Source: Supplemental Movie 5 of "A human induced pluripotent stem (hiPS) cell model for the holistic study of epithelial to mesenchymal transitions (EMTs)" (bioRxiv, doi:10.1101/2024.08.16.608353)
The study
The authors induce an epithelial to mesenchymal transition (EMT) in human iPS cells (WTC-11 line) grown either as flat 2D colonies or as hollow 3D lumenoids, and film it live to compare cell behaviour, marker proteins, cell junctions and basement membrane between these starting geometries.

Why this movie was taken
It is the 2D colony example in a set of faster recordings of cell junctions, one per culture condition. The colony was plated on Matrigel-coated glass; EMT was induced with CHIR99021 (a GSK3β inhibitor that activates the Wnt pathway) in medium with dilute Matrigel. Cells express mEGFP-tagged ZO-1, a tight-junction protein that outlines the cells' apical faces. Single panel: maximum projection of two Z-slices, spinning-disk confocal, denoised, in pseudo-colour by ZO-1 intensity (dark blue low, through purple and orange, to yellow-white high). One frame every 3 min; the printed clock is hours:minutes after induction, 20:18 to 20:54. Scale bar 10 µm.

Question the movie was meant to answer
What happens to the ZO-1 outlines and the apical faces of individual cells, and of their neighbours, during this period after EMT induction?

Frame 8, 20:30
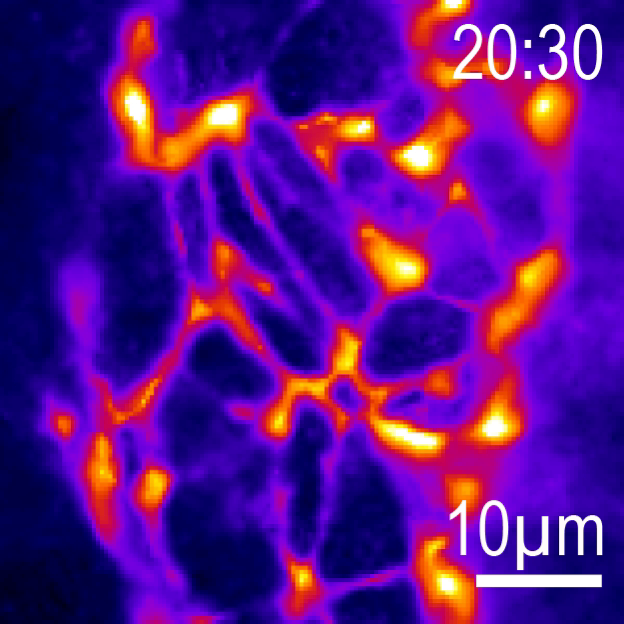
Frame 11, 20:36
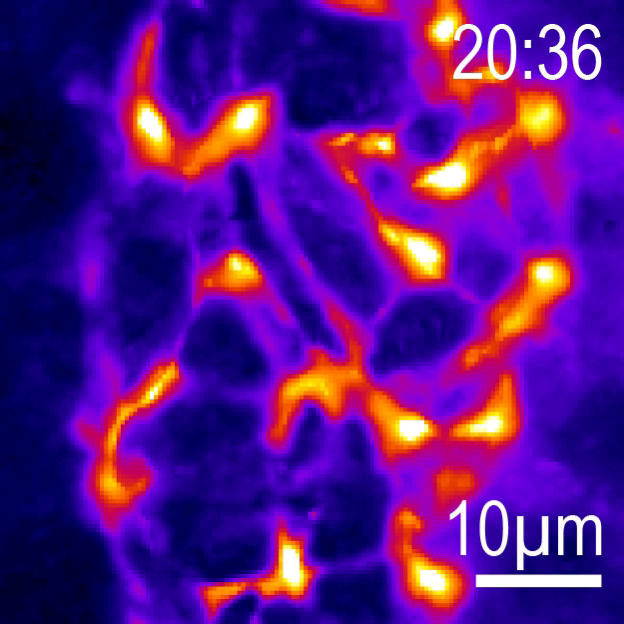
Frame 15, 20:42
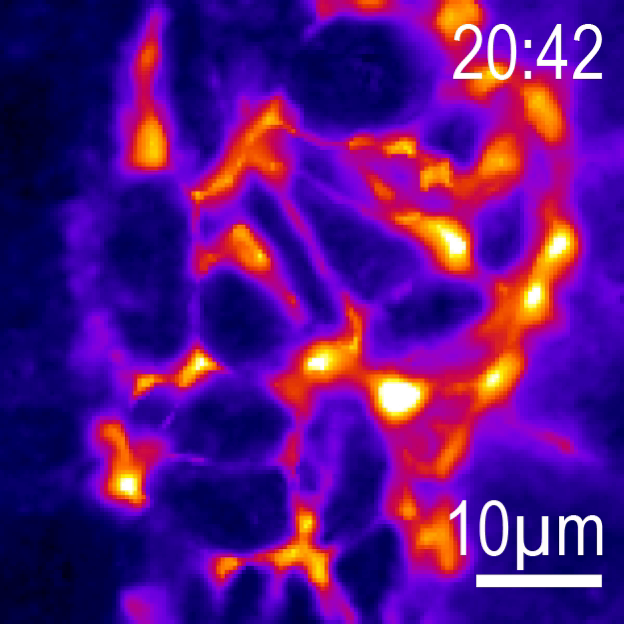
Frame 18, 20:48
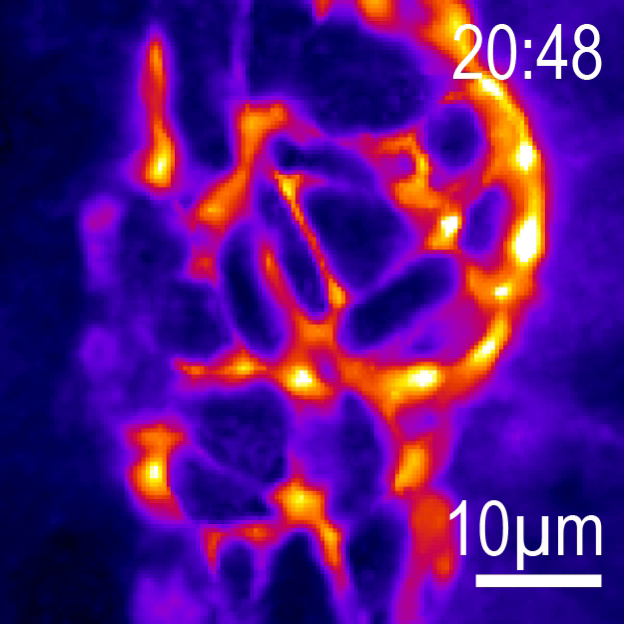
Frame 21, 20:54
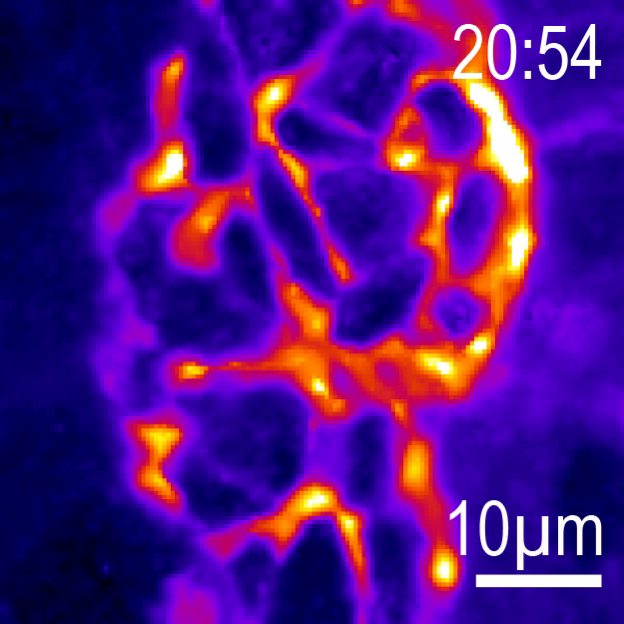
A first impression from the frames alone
Belts toward the flank break one after another while those on the opposite side join into an arc. The base of the V-shaped junction parts between 20:36 and 20:39, leaving its flank limb as an isolated dense bar through 20:54. The cord then loses its link to the edge above it by 20:42. By 20:45-20:48 that edge ends bluntly, several micrometres from the dense flank junction. Over the same interval the clumps on the opposite side fuse into the continuous arc. The notes report these separately. Together they suggest a polarised change, with the ZO-1 network uncoupling on one side and consolidating on the other. One guess is that the contracting arc overloads the weaker contacts on the flank. Another is that the flank cells are further along in EMT.

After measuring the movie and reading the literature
Flank junction gaps are real; polarity is unproven
As this colony of human stem cells undergoes EMT, two bright tight-junction cords on its left flank part (one is bridged again by the last frame) while junctions on the right join into an arc, but one movie of two slices cannot separate broken junctions from tilted ones or establish a side rule.

What could not be tested comes first: without full Z-stacks, E-cadherin, myosin or laser cuts, this movie cannot say whether a flank junction broke or tilted out of view, or why. There is one fast recording of a 2D colony, so a side rule cannot be replicated.

During EMT, cells shrink their apical faces and leave the sheet. The question was whether the tight-junction network comes apart on one flank while it consolidates on the other.

Two of the three described flank breaks are separate events, and both are seen. The V base opens by 20:39 (weakest link 113 to 76, then 47-62) with a gap of 2.4-3.1 um. The cord parts by 20:42 (113 to 44). The 'blunt edge' is the upper half of that cord, so it is the same gap. The V is not isolated to the end: a weaker bridge is back at 20:54. On the right, the upper arc's weakest link rises from about 60 to 173 by 20:48.

Is there a side bias? A survey of linked bright points, which finds both flank breaks, leans that way after 20:36: 6 of 21 pairs part on the left, 5 of 36 in the centre, 1 of 66 on the right. But the left pairs are only the two events already chosen, the right has one, and the centre parts too. Left pairs also join (2 of 15). Bright ZO-1 increases on the right without net loss on the left. I count this as weak support, not proof.

Cause is untested. The paper's YZ views show a dome that heightens and shrinks, and the movie projects two slices. Left edges are blurriest when the V opens, which favours tilt; they are sharper again when the cord has parted, which does not. Bright ends at the gaps, and E-cadherin decline from about 20 h (Fig. 6), favour some real loss.

The overload idea is weakened: the arc closes after both gaps, and no outward recoil is seen. Against my reading, the right border moved inward before the gaps, and a 3-min interval could miss recoil.

Parting is not peculiar to this flank: one thick lumenoid belt splits into two dense bars (link 170-176 to 71), and an edge clump separates in the PLF colony.

Fig. 7D shows this field but follows three closing faces. The nearest opened paper, PMC10171865, reports asynchronous junction shrinkage in mouse gastrulation. What is left as new is small: two cord partings near an arc, in one colony.

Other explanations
1) Real local ZO-1 loss or uncoupling without a side rule (about 25%). For: drops within one 3-min step, bright ends, parting in 2 of 2 other ZO-1 movies, E-cadherin timing. Against: the V is re-bridged; no stack.
2) True polarised uncoupling, flank ahead in EMT (about 12%). For: late pair survey 6 of 21 left against 1 of 66 right; right gains bright ZO-1. Against: only 2 left events against 1 right, partings in the centre too, no rise in left free ends or loss of bright area; no EMT marker.
3) Contracting arc overloads flank contacts (about 5%). For: the right border had already moved inward before the gaps, 573 to 537 px from 20:18 to 20:27, so tension before arc closure is possible. Against: over 20:30-20:42 that border moves out (541 to 561 px), the arc closes after both gaps, and the bar and blob drift inward rather than recoil outward. A 3-min interval could miss recoil. Untested.
4) Pure display or focus artefact (about 3%). Against: no scaling or saturation jump; the left and right change differently.

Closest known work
Nearest opened: PMC10171865 (opened, passages), ZO-1-GFP live imaging of mouse gastrulation EMT: asynchronous junction shrinkage, ratchet-like apical constriction, anisotropic junction proteins, dissolution of apical junctions. Same: unequal junction behaviour in ingressing epithelium. Left as new: only discrete bright belts parting into dense bars near a consolidating arc, in hiPS cells; two flank events in one colony.
PMC7616279 (opened, passages): mouse 3D EpiSC spheroids; delaminated cells lack apical ZO-1. No belt-break sequence in the passages read.
PMC4029171 (opened, passages): chick ingression as local events with a community effect; no ZO-1 belt readout in the passages read.
PMC5241865 (abstract only): contractile tricellular contacts and tight-junction belt displacement in EpCAM-deficient enterocytes.
PMC11324514 (abstract only): ZO-1 condensates wetting into belts; assembly, not EMT.

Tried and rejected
First link survey included printed text in its right-hand events and missed the V break between 20:36 and 20:39; discarded and redone with text masked. Free-end and component counts: free ends were not validated on small gaps, and component counts did not discriminate the movies, so both are weak. First arc endpoints jumped objects, redone in a check. Outward recoil: not seen. In a check several Movie 4 and Movie 6 endpoints jump objects or fall below threshold; the Movie 4 lower-cord and Movie 6 upper-bar numbers are not relied on. Two of five other movies were opened; the other three show nuclei and collagen IV.

